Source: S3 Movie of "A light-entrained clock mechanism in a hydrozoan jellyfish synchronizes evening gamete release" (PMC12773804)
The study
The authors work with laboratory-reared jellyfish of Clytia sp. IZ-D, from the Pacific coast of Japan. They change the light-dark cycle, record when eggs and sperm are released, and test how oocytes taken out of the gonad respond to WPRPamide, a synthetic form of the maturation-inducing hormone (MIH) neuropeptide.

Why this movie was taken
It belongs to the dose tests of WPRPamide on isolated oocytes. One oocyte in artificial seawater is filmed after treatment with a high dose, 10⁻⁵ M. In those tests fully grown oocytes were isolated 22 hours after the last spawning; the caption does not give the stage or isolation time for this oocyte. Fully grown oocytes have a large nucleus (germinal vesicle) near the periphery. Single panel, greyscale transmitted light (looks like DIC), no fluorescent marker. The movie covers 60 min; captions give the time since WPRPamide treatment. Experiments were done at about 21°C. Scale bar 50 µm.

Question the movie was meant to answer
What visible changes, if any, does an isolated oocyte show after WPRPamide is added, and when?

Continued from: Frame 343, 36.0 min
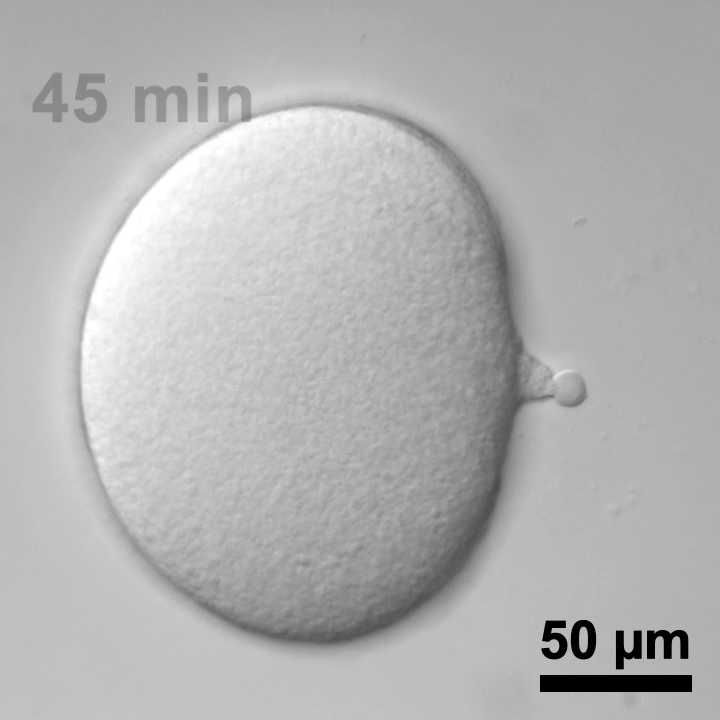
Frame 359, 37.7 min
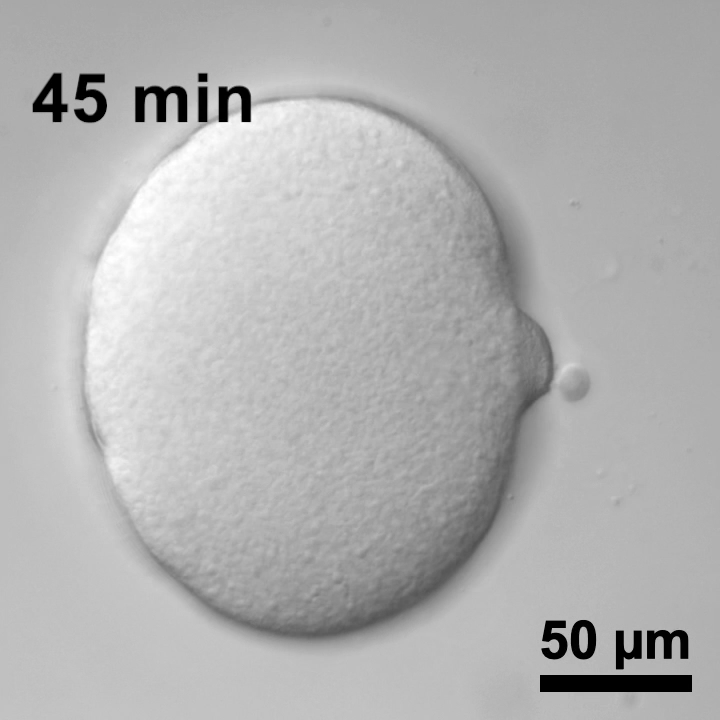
The oocyte is probably finishing first polar body emission. The granular cone that carried the bud swells into a rounded knob and then a broad dome, about 37 µm wide at its base compared with 20 µm before. The polar body stays about 11 µm wide, and by the end no neck is visible across the narrow gap. Abscission is likely, although a thin midbody bridge could be out of focus.

Cytoplasm has probably flowed into the dome, pushed by contraction elsewhere while the animal cortex is soft. The sunken surface around the former cone becomes shallower. Small indentations mark mainly the flanks at about 36.7 min, and about one image later the vegetal margin becomes clearly dented as well. Together these suggest uneven cortical contraction that may pass from the animal half toward the vegetal pole. In starfish oocytes the contraction wave at the end of meiosis I runs the other way, reaching the animal pole as the polar body forms (PMC5636809). With only two images in this interval, direction here is a tentative reading.

The main body remains flattened, so rounding has not resumed. Because the caption holds at 45 min and the images change in steps, the speed of this reshaping is uncertain. A second polar body has not appeared, and the dome alone does not show that meiosis II has begun.

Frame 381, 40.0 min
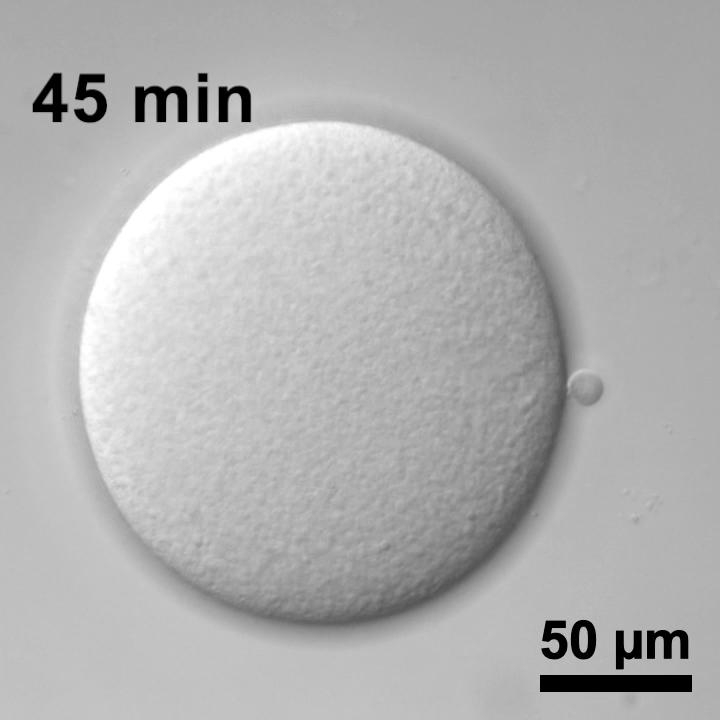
The oocyte is relaxing after the shape change that accompanied first polar body emission, probably because its cortical contraction has subsided and tension is evening out. The animal dome sinks to a low cone, then a slight point, and finally disappears into a smooth curve, while the indentations on the vegetal and flank margins smooth out. The body rounds from about 140 by 177 µm, excluding the dome, to about 160 by 165 µm, as cytoplasm redistributes at nearly constant volume. This reversal supports a transient contraction with a soft animal cortex, rather than lasting growth of the dome.

The polar body keeps its 11–12 µm size and stays beside the animal pole as the surface moves outward. A tiny nub briefly spans the gap, so a midbody remnant or surface coat may tether it; abscission is less certain than I suggested at 37.7 min.

The oocyte is probably assembling its meiosis II spindle, as *C. hemisphaerica* oocytes do without re-forming a nucleus, but no spindle or second bud is visible.

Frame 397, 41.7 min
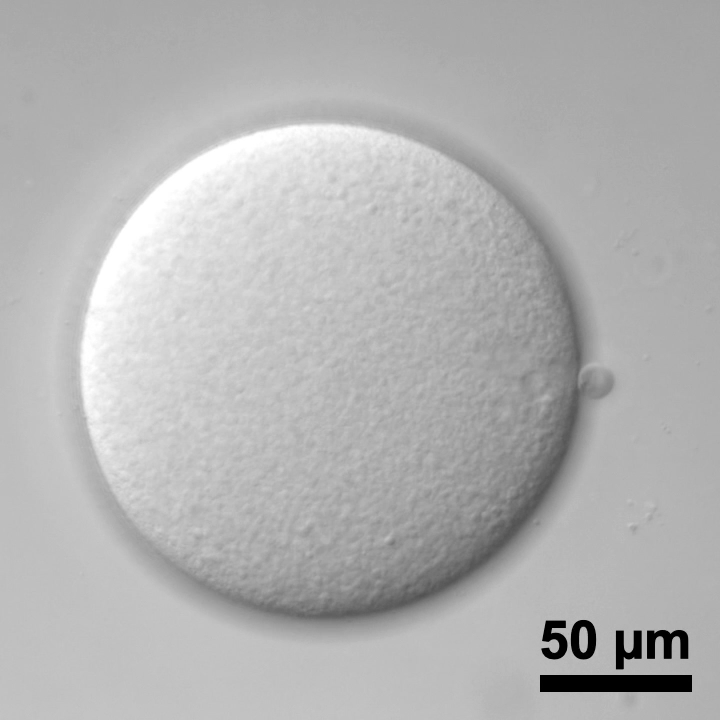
The oocyte completes its rounding after first polar body emission, so tension around its cortex is probably now nearly even. Its animal–vegetal axis lengthens in small steps from about 160 to 163 µm while its width falls from about 165 to 162 µm. Unlike the overshoot at 32 min, the change ends close to a sphere, as relaxation at constant volume would.

The first polar body stays about 11–12 µm wide and remains against the animal surface as that surface moves outward. This fits attachment by a midbody remnant or surface coat, but does not show whether abscission is complete.

From about 40.8 min, a small smoother spot, roughly 5–6 µm wide, appears among coarser granules about 12 µm beneath the polar body. It could be a yolk-poor region around the meiosis II spindle, which would be expected here, but a slight focus change could also reveal it. No spindle fibres, chromosomes, second bud or re-formed nucleus are visible, so progress through meiosis II remains an inference.

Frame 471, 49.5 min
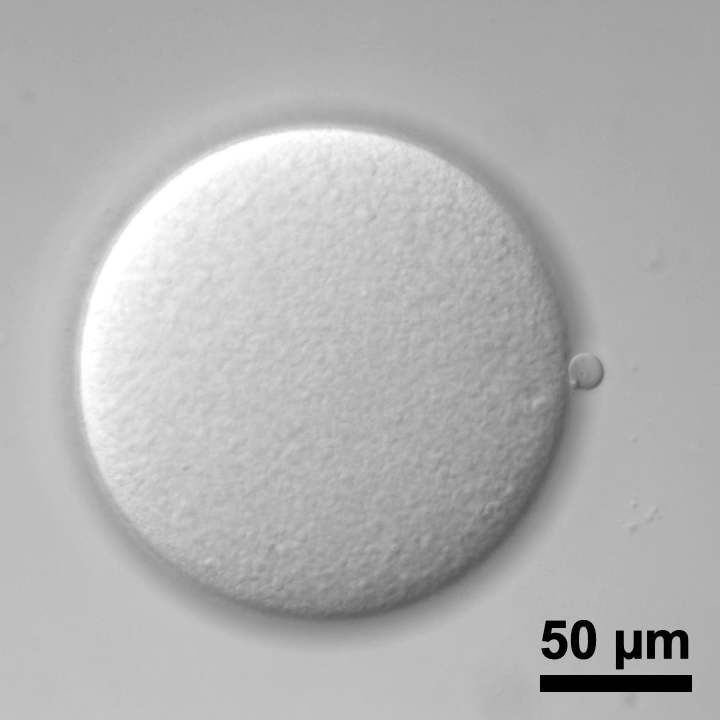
The oocyte pauses outwardly after first polar body emission, so it is probably in meiosis II, with any spindle assembly or chromosome alignment hidden in the yolky cytoplasm. Its outline stays almost circular, which suggests that cortical tension remains even and that no new contraction has begun. Both diameters read about 2 µm smaller, near 161 µm, but the focus shifts around 45 min, so this is not good evidence of shrinkage.

The first polar body stays about 11–12 µm wide beside the animal pole. Now in sharper focus, it shows a tiny nub at its base against the oocyte, strengthening the case for a tether such as a midbody remnant or surface coat.

A small irregular spot remains about 10 µm beneath the animal surface through the focus change. It may mark the meiosis II spindle region, but a granule cluster is equally possible. No second bud or pronucleus is visible, so meiosis II has not visibly finished.

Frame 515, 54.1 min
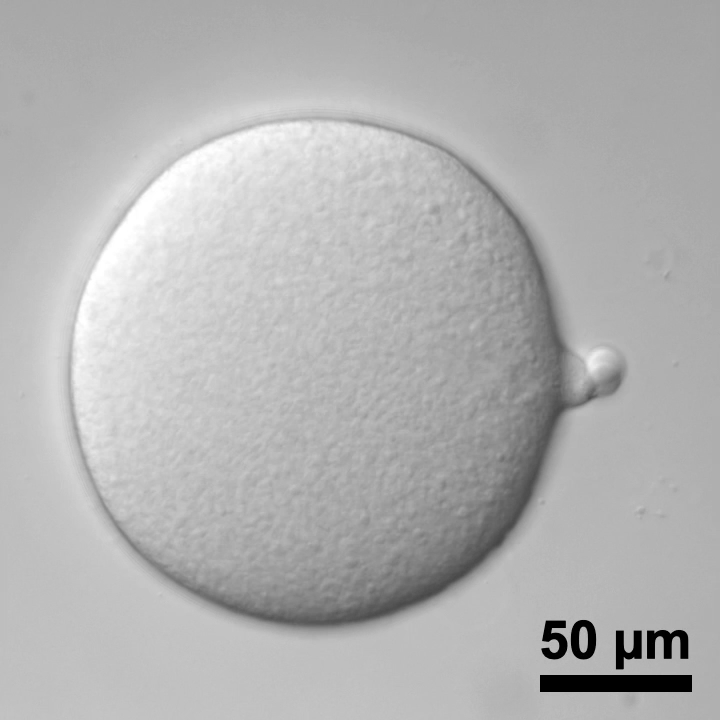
The oocyte is probably extruding its second polar body, so it has most likely passed anaphase II and begun another very unequal cytokinesis. The animal surface stays quiet until about 52 min, is a sharp cone in the next image at 52.5 min, and by 54 min is a stalk topped by smooth rounded bodies. This repeats the cone and bud of the first emission at the same site, as expected if the meiosis II spindle sits at the animal cortex and RhoA-driven actomyosin pinches above it. Overlapping outlines at the tip suggest that the first polar body, out of focus at 52.5 min, now lies against the new bud, so abscission cannot be judged.

The body widens only slightly across the animal–vegetal axis once the cone is up, from about 164 to 166 µm; the larger apparent step from 161 µm coincides with a sharper focus. One flank becomes slightly uneven, which suggests renewed but so far milder cortical contraction. A similar spot stays about 13 µm deep as the cone rises, weakening my suggestion that it marked the spindle. No pronucleus is visible.

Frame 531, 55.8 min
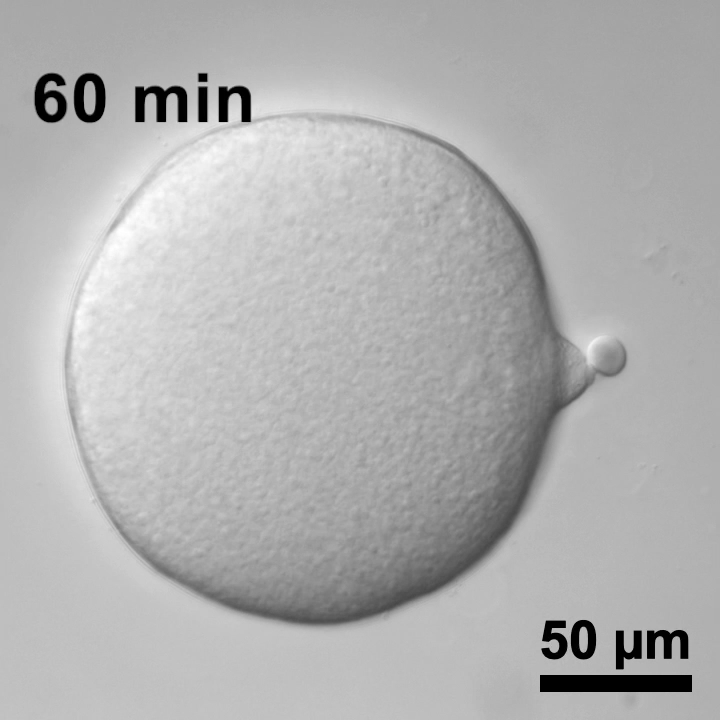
The oocyte is continuing second polar body emission, and its cortex is probably contracting unevenly again as cytokinesis pulls against a soft animal pole. The stalk broadens into a granular cone, about 24 µm wide at its base, with a rounded distal edge. A smooth sphere about 12 µm wide now sits clearly on its tip. Its size matches the first polar body, which could have been pushed outward while the rounded lobe beneath becomes the second, but the reverse is also possible. Only one separate sphere can be counted, so completed abscission cannot be claimed.

The flank margins become wavy and slightly faceted first, and the vegetal margin follows by 55.7 min, with a thin clear rim outside the granules in places, while the body widens to about 169 µm. This repeats the order of denting seen at the first emission, from the animal half toward the vegetal pole, and strengthens my reading of renewed contraction, so far milder than the first. The caption now reads 60 min, placing this event about 15 min after first polar body emission. No pronucleus is visible.

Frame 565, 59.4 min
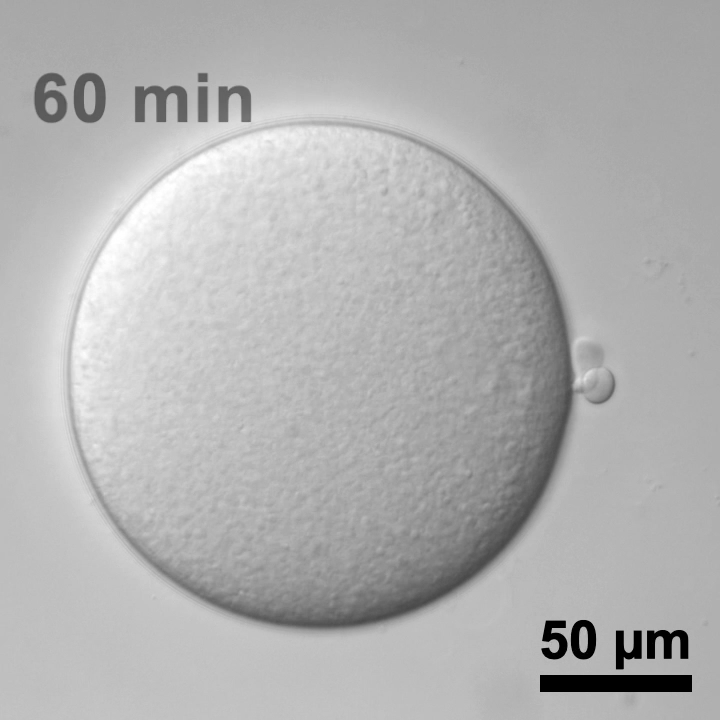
The oocyte has probably completed meiosis II and become a haploid egg, and its cortex relaxes as second polar body emission ends. The granular cone sinks to a low point by 56.9 min and is gone by 57.6 min, while the wavy margins smooth out. The body rounds from about 160 by 168 µm to 164 by 166 µm, then holds steady, repeating the contraction and recovery of the first emission. Most of the cone was therefore oocyte cytoplasm that flowed back, not a lobe becoming the polar body, as I suggested at 55.8 min.

Two smooth bodies now sit at the animal pole: a sphere about 11 µm wide, joined to the egg by a short nub, and a fainter one partly out of focus. They are probably the two polar bodies, but their order and abscission remain uncertain. In *C. hemisphaerica*, Mos–MAPK signalling holds unfertilised eggs in G1 after meiosis; no pronucleus is visible here to confirm that state. This oocyte's sequence fits full maturation within an hour of WPRPamide, without the gonad.

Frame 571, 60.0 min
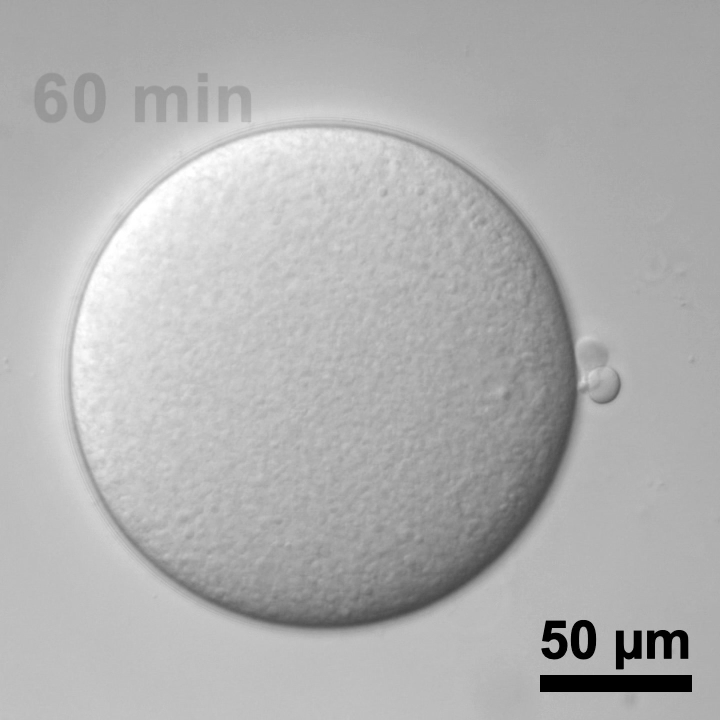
The egg finishes rounding after second polar body emission, so its cortical tension is probably nearly even again. Its animal–vegetal axis lengthens from about 165 to 166 µm while its width falls from about 166 to 165 µm, in one small step near 59.7 min. That is the last of the same relaxation, now close to a sphere.

Both smooth bodies stay at the animal pole, one still joined by its nub, so they move outward with the surface. This fits attached polar bodies, but does not settle their order or abscission.

A small spot, about 4–5 µm wide, becomes clearer about 25 µm beneath them in that same step. It could be an early female pronucleus, expected as an unfertilised egg enters G1. However, no envelope is resolved, the movie has no later image to show whether the spot lasts, and a granule cluster brought into focus is equally possible. Meiotic completion therefore still rests on the two polar bodies.

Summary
MIH ends the oocyte's prophase arrest; in *C. hemisphaerica* it acts through a receptor, cAMP/PKA and Cdk1–cyclin B. WPRPamide stands in for it here, without the gonad. The oocyte began with an intact germinal vesicle about 70 µm wide near the future animal pole. By frame time, its nuclear border faded from about 3 min and the nucleus collapsed from 4.4 min, while the cell flattened along the animal–vegetal axis from about 172 to 156 µm. By about 9 min the border was gone (caption 5 min). The oocyte then lengthened to about 176 µm. A yolk-poor remnant of nucleoplasm shrank and moved from about 50 to 13 µm below the animal surface before disappearing near 20 min. The oocyte then rounded and flattened again. At the animal pole it extruded a first polar body (caption 45 min; frame time 33–36 min), relaxed, and repeated a milder contraction with a second (caption 60 min; frame time 52–56 min). It ended nearly spherical with two small bodies attached, probably a haploid egg. Frame times and captions disagree. Cdk1, spindles and chromosomes were not visible.

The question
After WPRPamide, the oocyte lost its germinal vesicle, emitted a first polar body and then a second, which together indicate resumed and probably completed meiosis. By the captions these came at about 5, 45 and 60 min. The sequence is clear: compare the intact nucleus at 0.0 min with its remnant at 10.7 min, no polar body at 29.7 min, one at 41.7 min and two at 60.0 min. The movie answers "what" clearly but "when" only partly. Its 77 separate images do not fit the captions evenly: 38 image steps separate the 5 and 45 min captions, but 23 separate 45 from 60 min. At one image per minute, as in another movie of the study, the second emission would fall nearer 68 min, so 60 min may be rounded. In *C. hemisphaerica*, breakdown takes 10–15 min and both divisions finish within two hours (PMC7290932), so this oocyte was fast; dose, temperature or species could explain that. One oocyte with no matched untreated control or lower dose cannot prove that the peptide caused this, or show dose dependence. A younger isolated oocyte in another movie kept its nucleus for 60 min, which is suggestive only. Fertilisability was not tested.

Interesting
1. The yolk-poor remnant moved about 40 µm toward the animal pole in about 11 min of frame time, to where the polar bodies later formed. I am fairly sure of the movement, since the long axis stayed in view, and less sure that it carries the chromosomes. An anchored actin network does this in starfish (PMC5788506). Track labelled DNA, tubulin and actin, with actin and microtubule inhibitors.

2. The oocyte flattened as its nucleus collapsed, then lengthened, then reversed before the first emission. Computed volume stayed within about 1% over the first 10 min, so these are real shape changes. Starfish oocytes also change shape at entry into and exit from meiosis (PMC5636809); the cause here is unknown. Combine a Cdk1 sensor with 3D imaging.

3. Each polar body emission came with oocyte flattening, a granular animal cone that later sank back, and dents; the first flattening was stronger (about 142 by 177 µm, against 160 by 168 µm). The dents appeared on the flanks before the vegetal margin, the opposite order to the starfish wave. I am fairly sure of the shapes, less of the direction, which rests on few images. Image myosin and active RhoA faster, and inhibit ROCK.

